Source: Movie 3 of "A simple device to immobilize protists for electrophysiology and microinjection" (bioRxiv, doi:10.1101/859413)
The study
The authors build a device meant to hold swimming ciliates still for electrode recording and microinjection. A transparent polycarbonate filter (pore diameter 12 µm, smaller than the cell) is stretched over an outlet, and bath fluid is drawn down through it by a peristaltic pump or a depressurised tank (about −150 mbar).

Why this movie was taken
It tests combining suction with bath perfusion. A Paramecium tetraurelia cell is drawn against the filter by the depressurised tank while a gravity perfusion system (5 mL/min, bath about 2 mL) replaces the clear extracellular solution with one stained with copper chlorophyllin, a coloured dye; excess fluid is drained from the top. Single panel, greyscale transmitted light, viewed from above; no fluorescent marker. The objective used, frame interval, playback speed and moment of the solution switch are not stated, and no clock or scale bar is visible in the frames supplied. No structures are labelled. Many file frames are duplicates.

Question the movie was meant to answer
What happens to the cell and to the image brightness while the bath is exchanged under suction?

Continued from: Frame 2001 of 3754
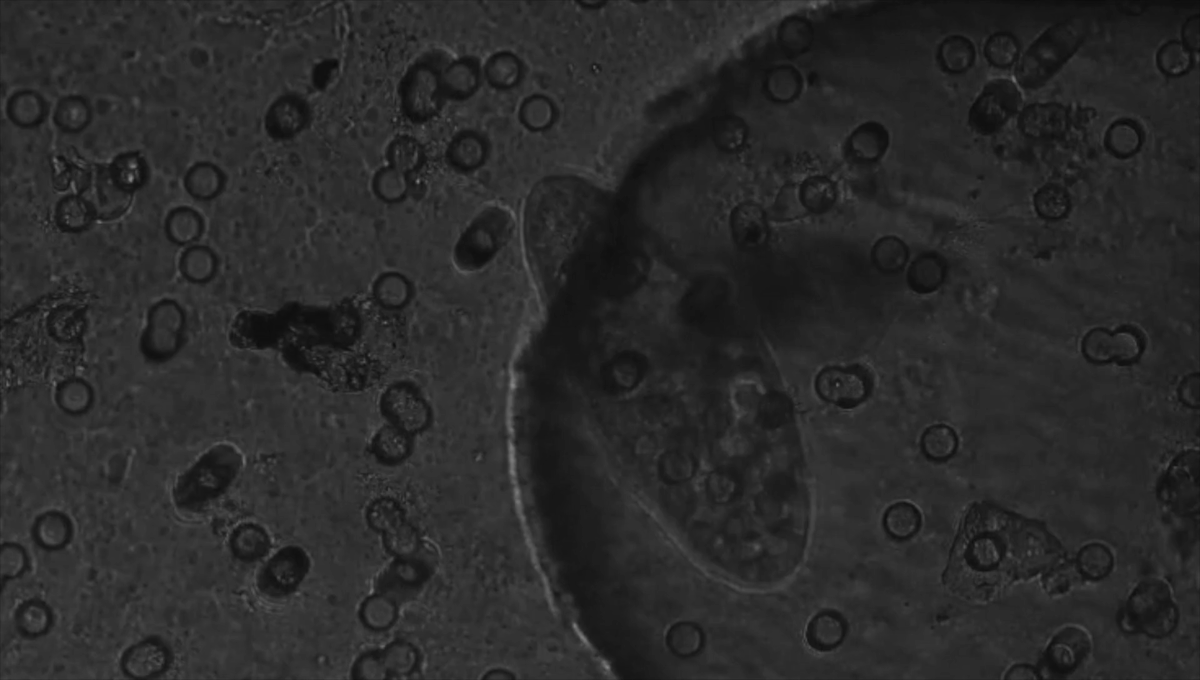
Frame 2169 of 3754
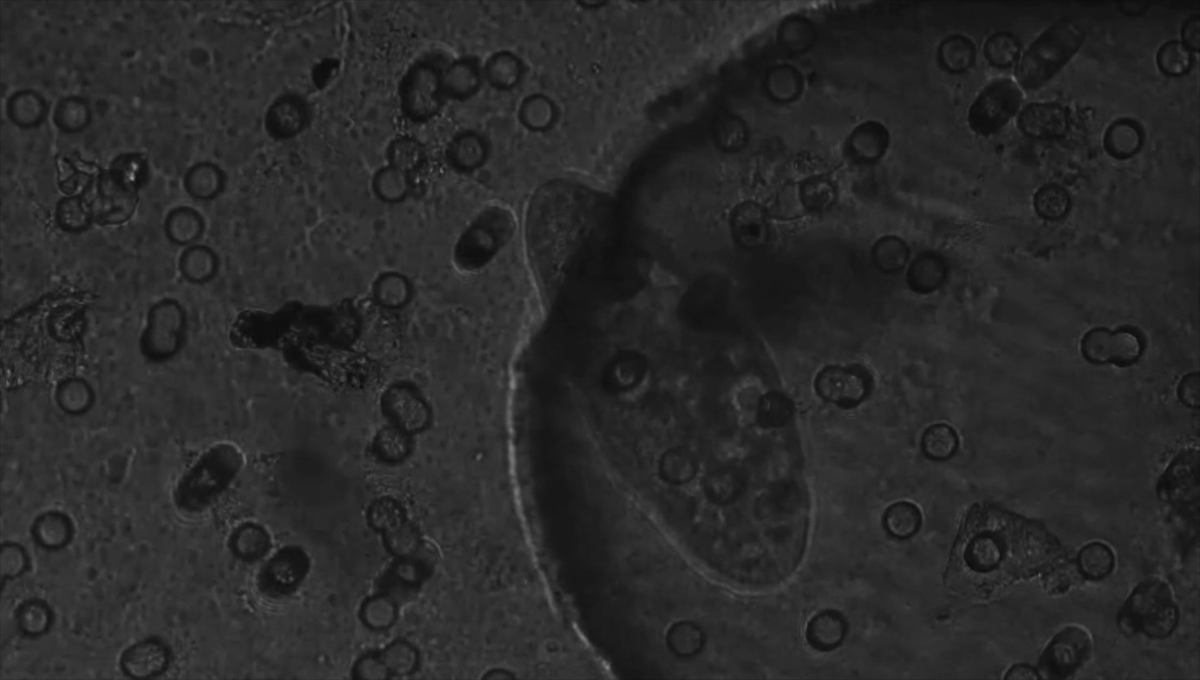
The Paramecium's contents keep changing locally under a cortex that suction still holds in place. Near the side facing the outlet, the curved pale compartment stays beside the same pore for this whole interval, then becomes somewhat less distinct toward the end. Vesicles around it shift by only about a tenth of a pore width, while the pores seen through the cell keep their places. A vacuole turning slightly or drifting out of focus would explain this better than one carried along by cyclosis. Partial emptying of a contractile vacuole is possible too, but a fade without a clear collapse and refilling does not show it.

The end beyond the rim draws in only a little, so the balance between suction and any ciliary push holds, and the smooth cortex shows no rupture.

The bath darkens at most slightly, so chlorophyllin may be nearing a plateau. A blurred shadow appears over the support only at the end; being so local, it is probably something out of focus overhead, perhaps a free-swimming cell, rather than the general rise in dye.

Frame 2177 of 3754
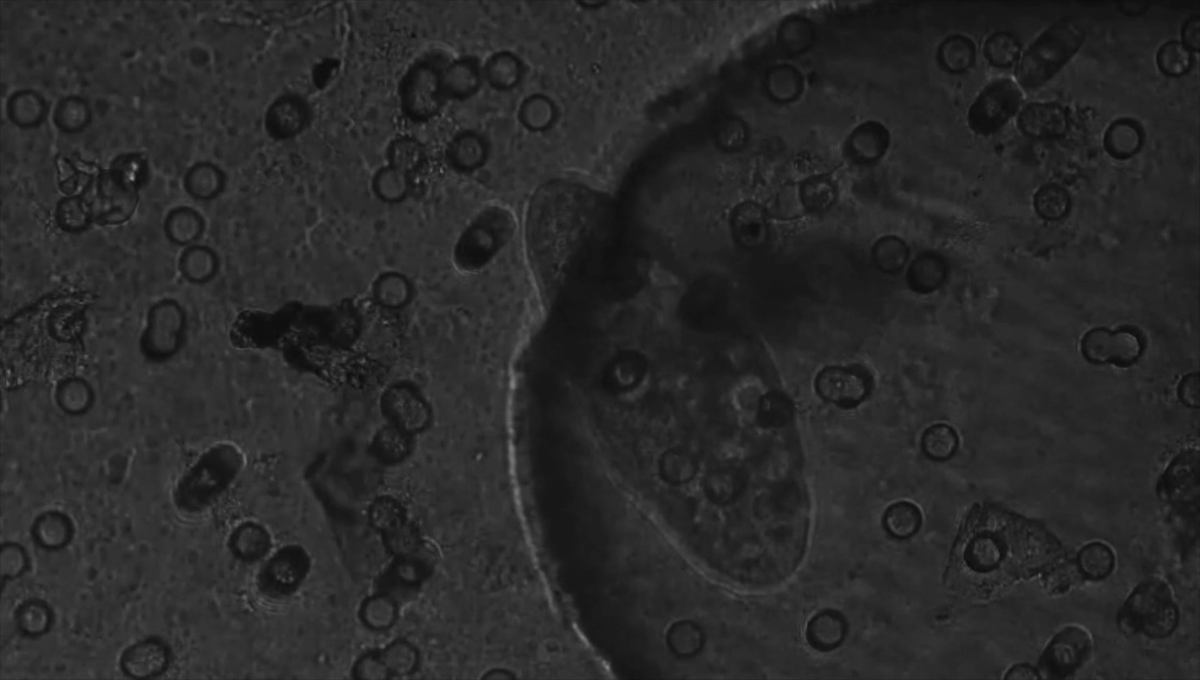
The Paramecium stays held without visible change: the part over the outlet and the end beyond the rim keep their outlines against the pores, and the cortex is smooth. The vesicles and rounded bodies inside hardly shift, which says little about cyclosis over so short a stretch.

The blurred object over the support, just beyond the rim, now comes into partial focus as an angular, folded sheet with fairly straight edges. It is therefore probably a flake of inert debris sinking onto the filter, and my earlier suggestion of a free-swimming cell now looks unlikely. Gravity or residual downward flow could have brought it down; its landing alone does not show that suction acts there. It settles clear of the held cell, which does not lurch or shift, so any local change in flow is too small to disturb the hold.

The bath shows no clear further darkening, which is too brief a test of whether chlorophyllin has levelled off.

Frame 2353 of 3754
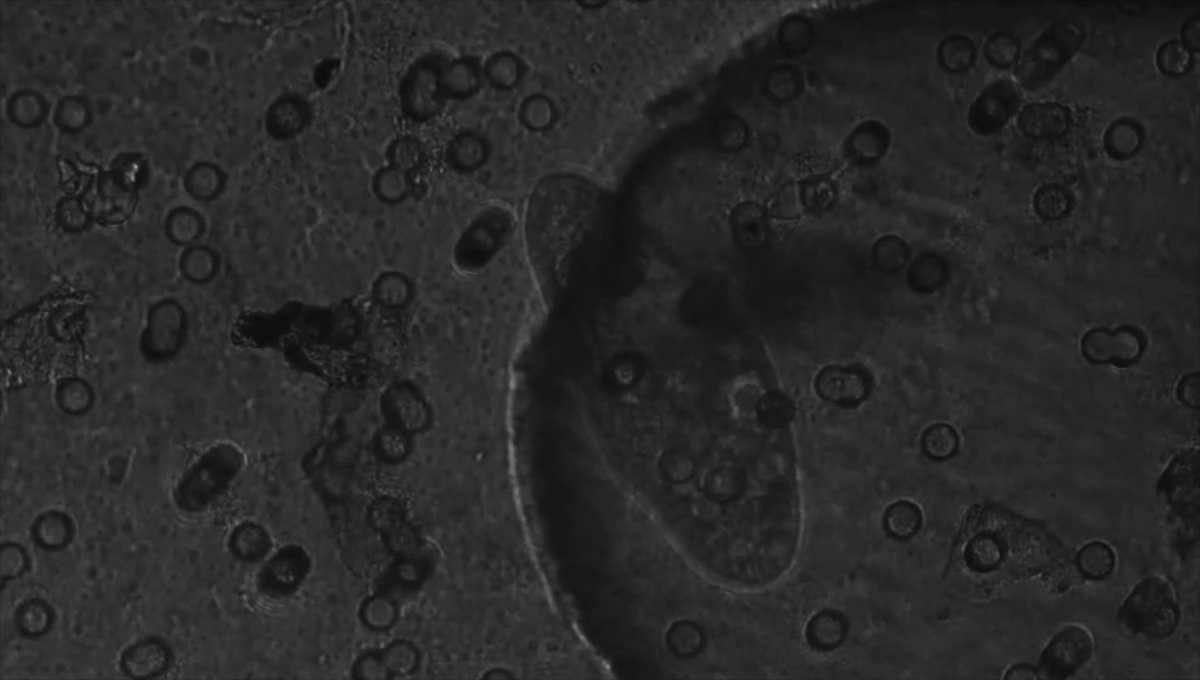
The Paramecium stays pinned, but its body over the outlet narrows slightly. From about frame 2190, the cortex facing the open filter draws inward gradually, by about a quarter of a pore width, while the rim-facing edge and the far tip hardly move and the pores stay put. The body there is about 5% narrower by the end. This starts soon after the flake settled on the support, but nothing shows that the flake altered the flow at the cell. The end beyond the rim extends only marginally, so cytoplasm may have shifted toward it. A slight roll, local suction or a small loss of cell volume could also explain the narrowing, and one focal plane cannot measure volume.

The pale compartment near that cortex persists beside the same pore, with a brighter, irregular upper border, while smaller vesicles around it regroup. Its earlier fading therefore probably reflected a change of orientation or focus rather than a contractile vacuole emptying. The contents move with the narrowing body; no circulation is evident.

The bath darkens slightly further, so chlorophyllin may not yet have levelled off, as I suggested earlier. The narrowing overlaps with this but is too small to assign to the dye, and the smooth cortex still shows no rupture.

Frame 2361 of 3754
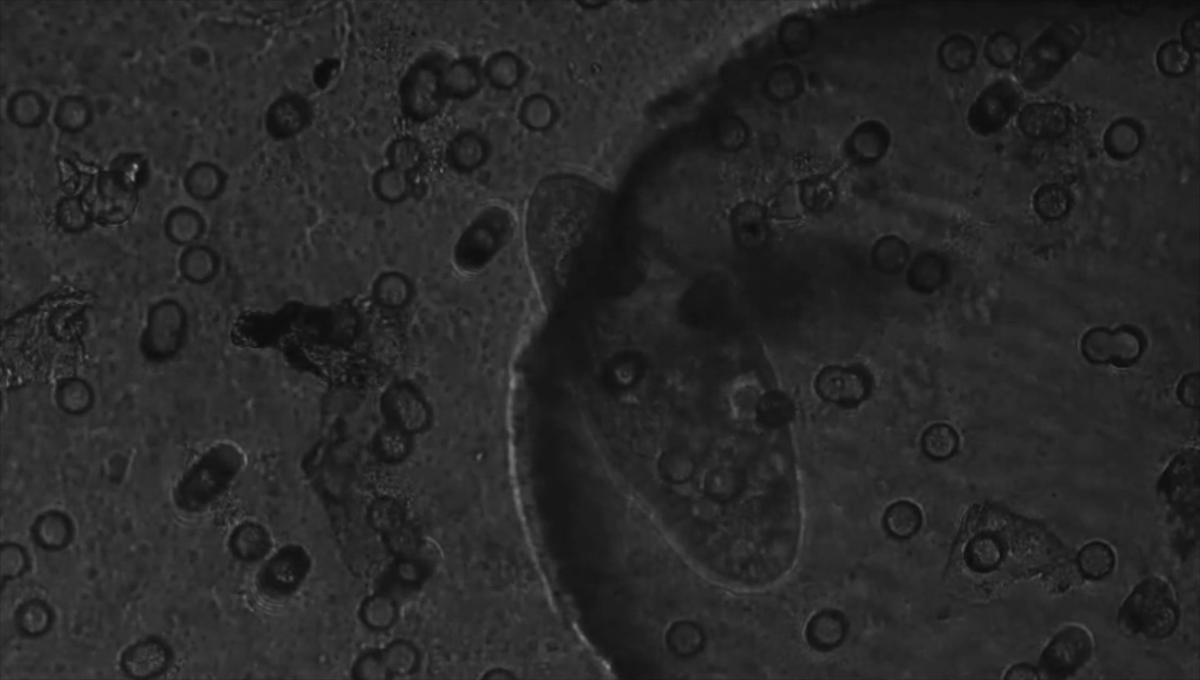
The Paramecium stays held without visible change. Its slightly narrowed part over the outlet neither rebounds nor narrows further against the neighbouring pores, and the end beyond the rim keeps its posture. The narrowing was therefore not a brief twitch caught in a single frame, but so short a stretch cannot separate a slight roll from local suction or a small loss of volume.

Inside, the pale compartment keeps its place and its brighter upper border, and the vesicles and rounded bodies near it hardly shift. With duplicate frames in the file, that does not mean cyclosis has stopped. Nor does the compartment collapse, so there is still no sign of a contractile vacuole emptying.

The bath shows no clear further darkening, which is too brief a test of whether chlorophyllin has levelled off. The smooth cortex shows no rupture in the dyed solution.

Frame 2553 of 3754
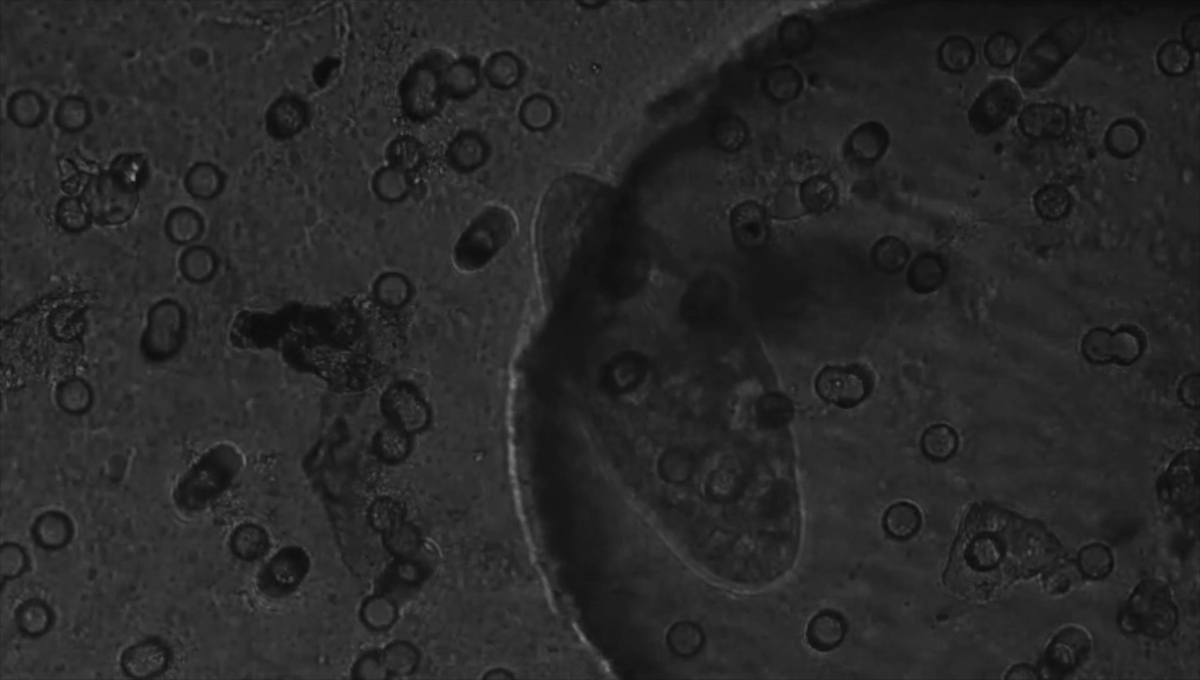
The Paramecium shifts rather suddenly midway, after a spell of further slow narrowing, while suction holds it. The cortex facing the open filter draws inward until about frame 2400. Then, between about frames 2450 and 2480, that cortex moves back out by roughly an eighth of a pore width as the outer flank of the end beyond the rim pulls in by about a quarter of one. Both then keep their new places. Coarse granules inside the free end become fewer at the same time. Cytoplasm moving back toward the main body would fit these paired changes; so would a slight roll or slide of the whole cell, and one focal plane cannot separate them.

The pale compartment over the outlet begins to lose its clear border during this shift, beside the same pore. That points to a change of tilt or focus rather than cyclosis carrying it away or a contractile vacuole emptying. A dark rounded body, probably a food vacuole, lies nearer the tip beneath the outlet-facing cortex.

The bath barely darkens further, so chlorophyllin may be near a plateau, and rising dye does not readily explain the sudden shift. The cortex stays smooth and intact.

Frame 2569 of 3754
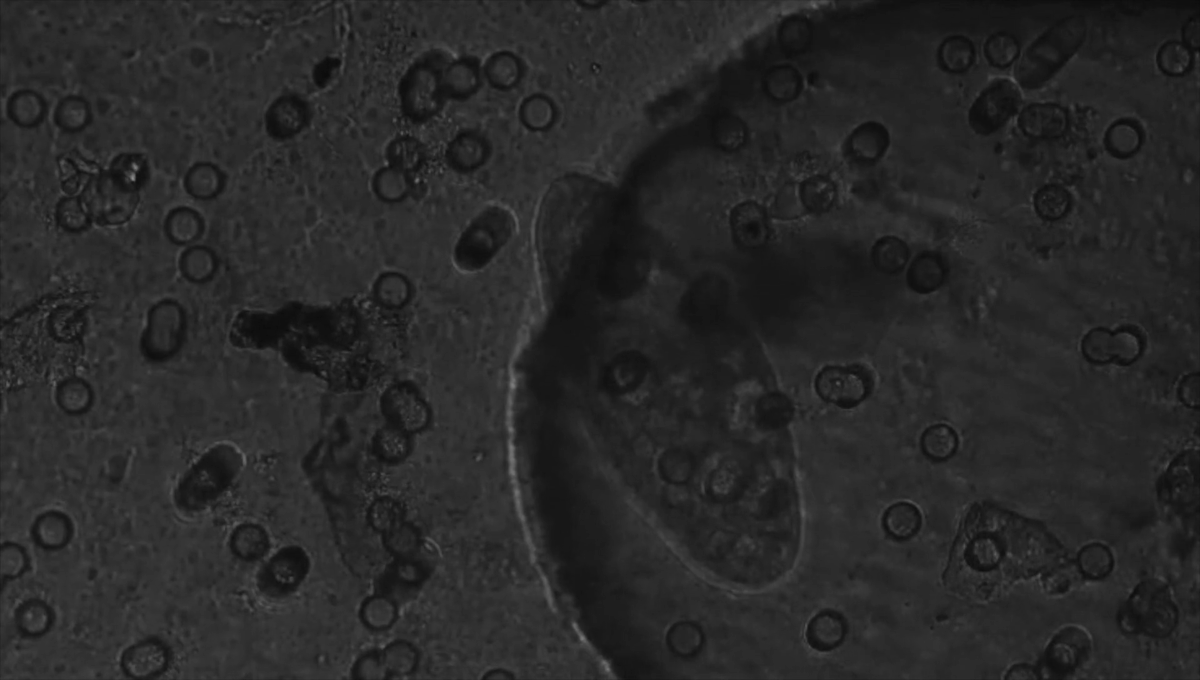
The Paramecium stays held without clear change. The end beyond the rim, which had drawn in, neither re-extends nor retracts further against the neighbouring pore, so that retraction has held across this short stretch instead of rebounding at once. Suction and any ciliary push therefore appear balanced for now, although the cilia are unresolved and could still be beating.

Inside the part over the outlet, the bright, irregular patch near the outlet-facing cortex and the dark rounded bodies, probably food vacuoles, keep nearly the same arrangement. So short a stretch, in a file with duplicate images, neither supports nor weakens cyclosis, and no contractile vacuole collapse is seen.

The bath shows no clear further darkening, which is compatible with chlorophyllin nearing a plateau but too brief a test of it. The smooth cortex still shows no rupture in the dyed solution.

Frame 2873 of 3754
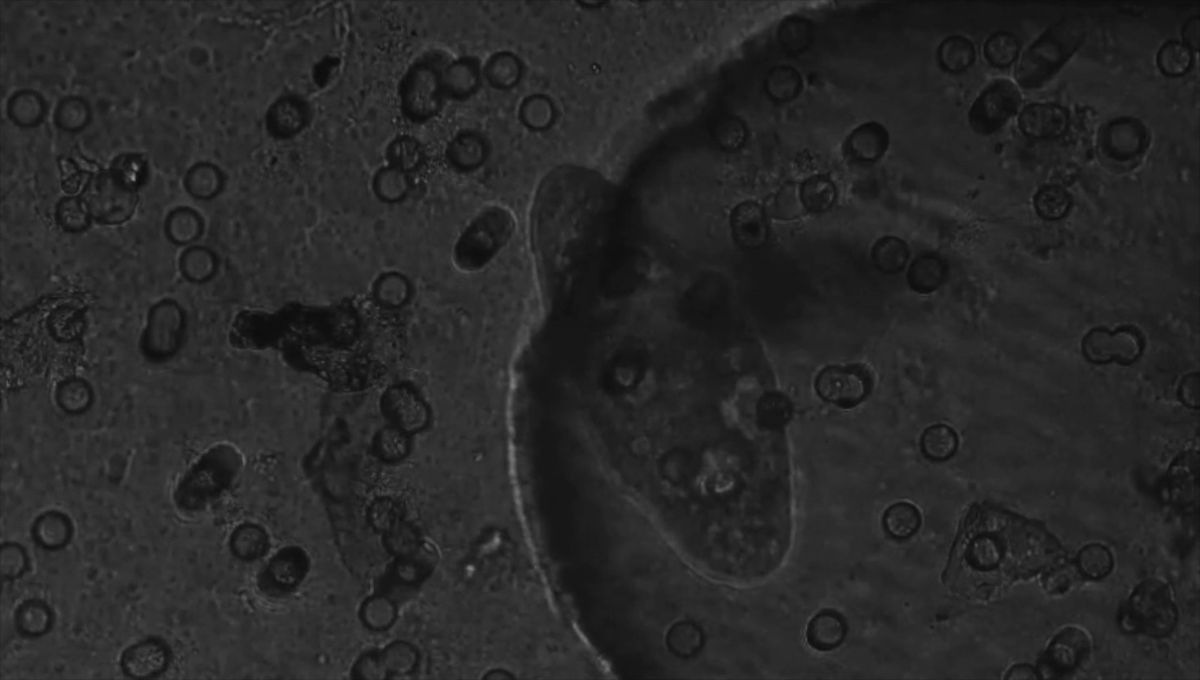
The Paramecium yields slightly without escaping, mostly in one episode early in this interval. Between about frames 2590 and 2680, the outlet-facing cortex draws inward again and the far tip draws back toward the rim by about a fifth of a pore width, while the end beyond the rim becomes broader again; it then creeps outward more slowly. The pores stay put. Because both ends shift in roughly the same direction, a small slide of the whole body is probable, although the part over the outlet also narrows by several per cent, so cytoplasm moving toward the free end or a slight roll could add to it. Ciliary thrust or altered flow could drive the slide. The earlier retraction of the free end has again reversed.

During the same episode, a bright, irregular cluster becomes prominent over one of the pores seen through the cell. It could be refractile granules brought there by the shift, or material caught between cell and filter. The dark body near the tip, probably a food vacuole, becomes indistinct. These changes follow the body's shift, so they do not show cyclosis.

The bath hardly darkens, compatible with chlorophyllin nearing a plateau. The cortex stays smooth, without visible rupture.

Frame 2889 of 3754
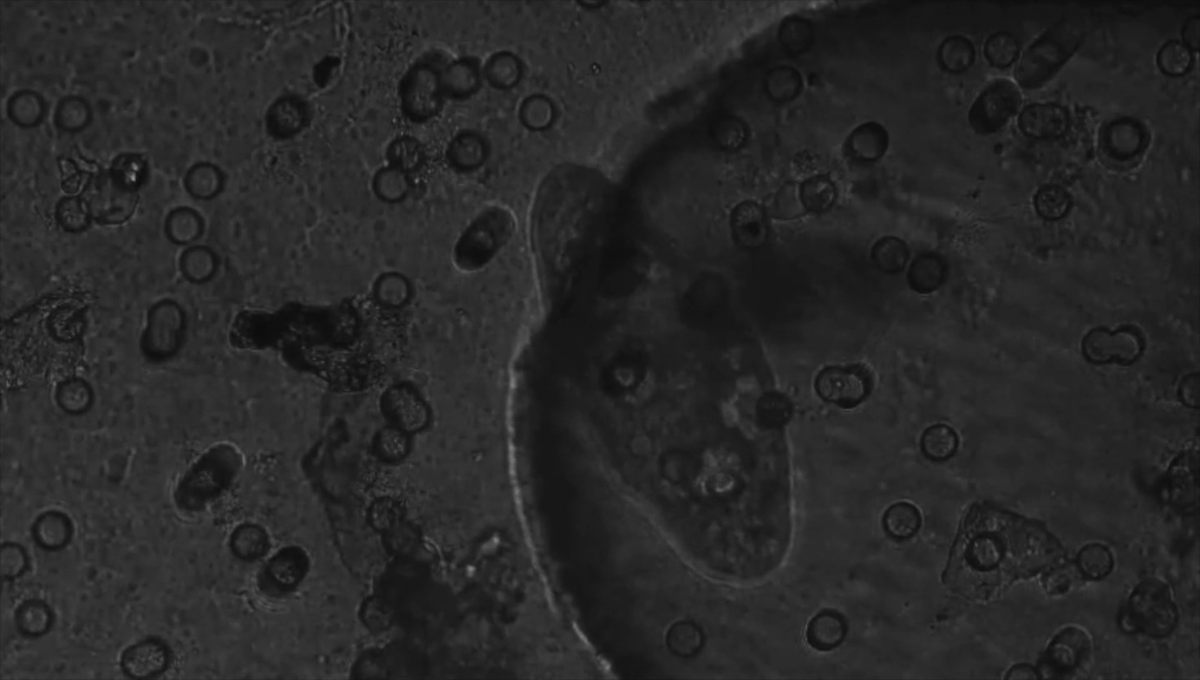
The Paramecium stays held without visible displacement. The end beyond the rim keeps its extended posture, and the tip over the outlet keeps its place against the pores, so the small slide I thought probable neither continues nor reverses here. The bright, irregular cluster and the neighbouring vesicles hardly shift, which is too brief a test of cyclosis.

A dark, ragged clump arrives abruptly over several pores on the support, just beyond the rim, and then largely stays there. Its uneven, granular texture suggests aggregated debris, perhaps carried in by the perfusion, rather than a swimming cell; undissolved dye is another possibility. It dims the light only locally, so it should not be counted as rising chlorophyllin, and the fluid elsewhere shows no clear further darkening. The clump settles clear of the cell, whose smooth cortex neither lurches nor ruptures, so any change it makes to local flow is too small to upset the hold visibly.

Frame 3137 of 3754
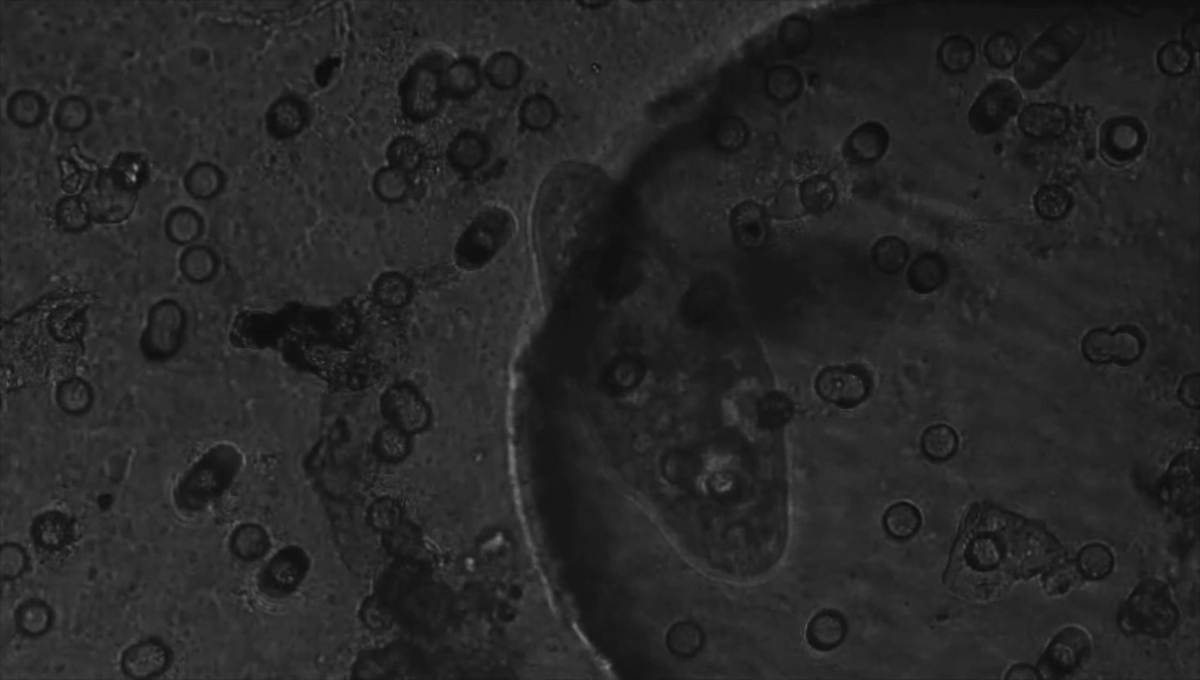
The Paramecium keeps its hold while its contents change only locally. Inside the part over the outlet, the bright, irregular cluster becomes more compact but stays over the same pore. In the end beyond the rim, coarse granules shift along the side nearest the rim and later become fewer. A slight tilt or focus change could produce both, and neither shows circulation. The free end creeps outward a little further, and the outlet-facing cortex inward, so the earlier probable slide has slowed but not quite stopped.

Near frame 3020, fine particles collect abruptly on and beside several pores over the support. As they arrive, the cell twitches: its free end draws back and its outlet-facing cortex moves outward by about a tenth of a pore width, and both return within some tens of frames, while the pores stay put. A brief change in flow could have moved both particles and cell; a short contraction or ciliary response is also possible. Some residual drawdown may therefore reach beyond the rim, although particles settling and sticking would look similar.

The bath over the outlet hardly darkens, compatible with chlorophyllin nearing a plateau, and the smooth cortex shows no rupture.

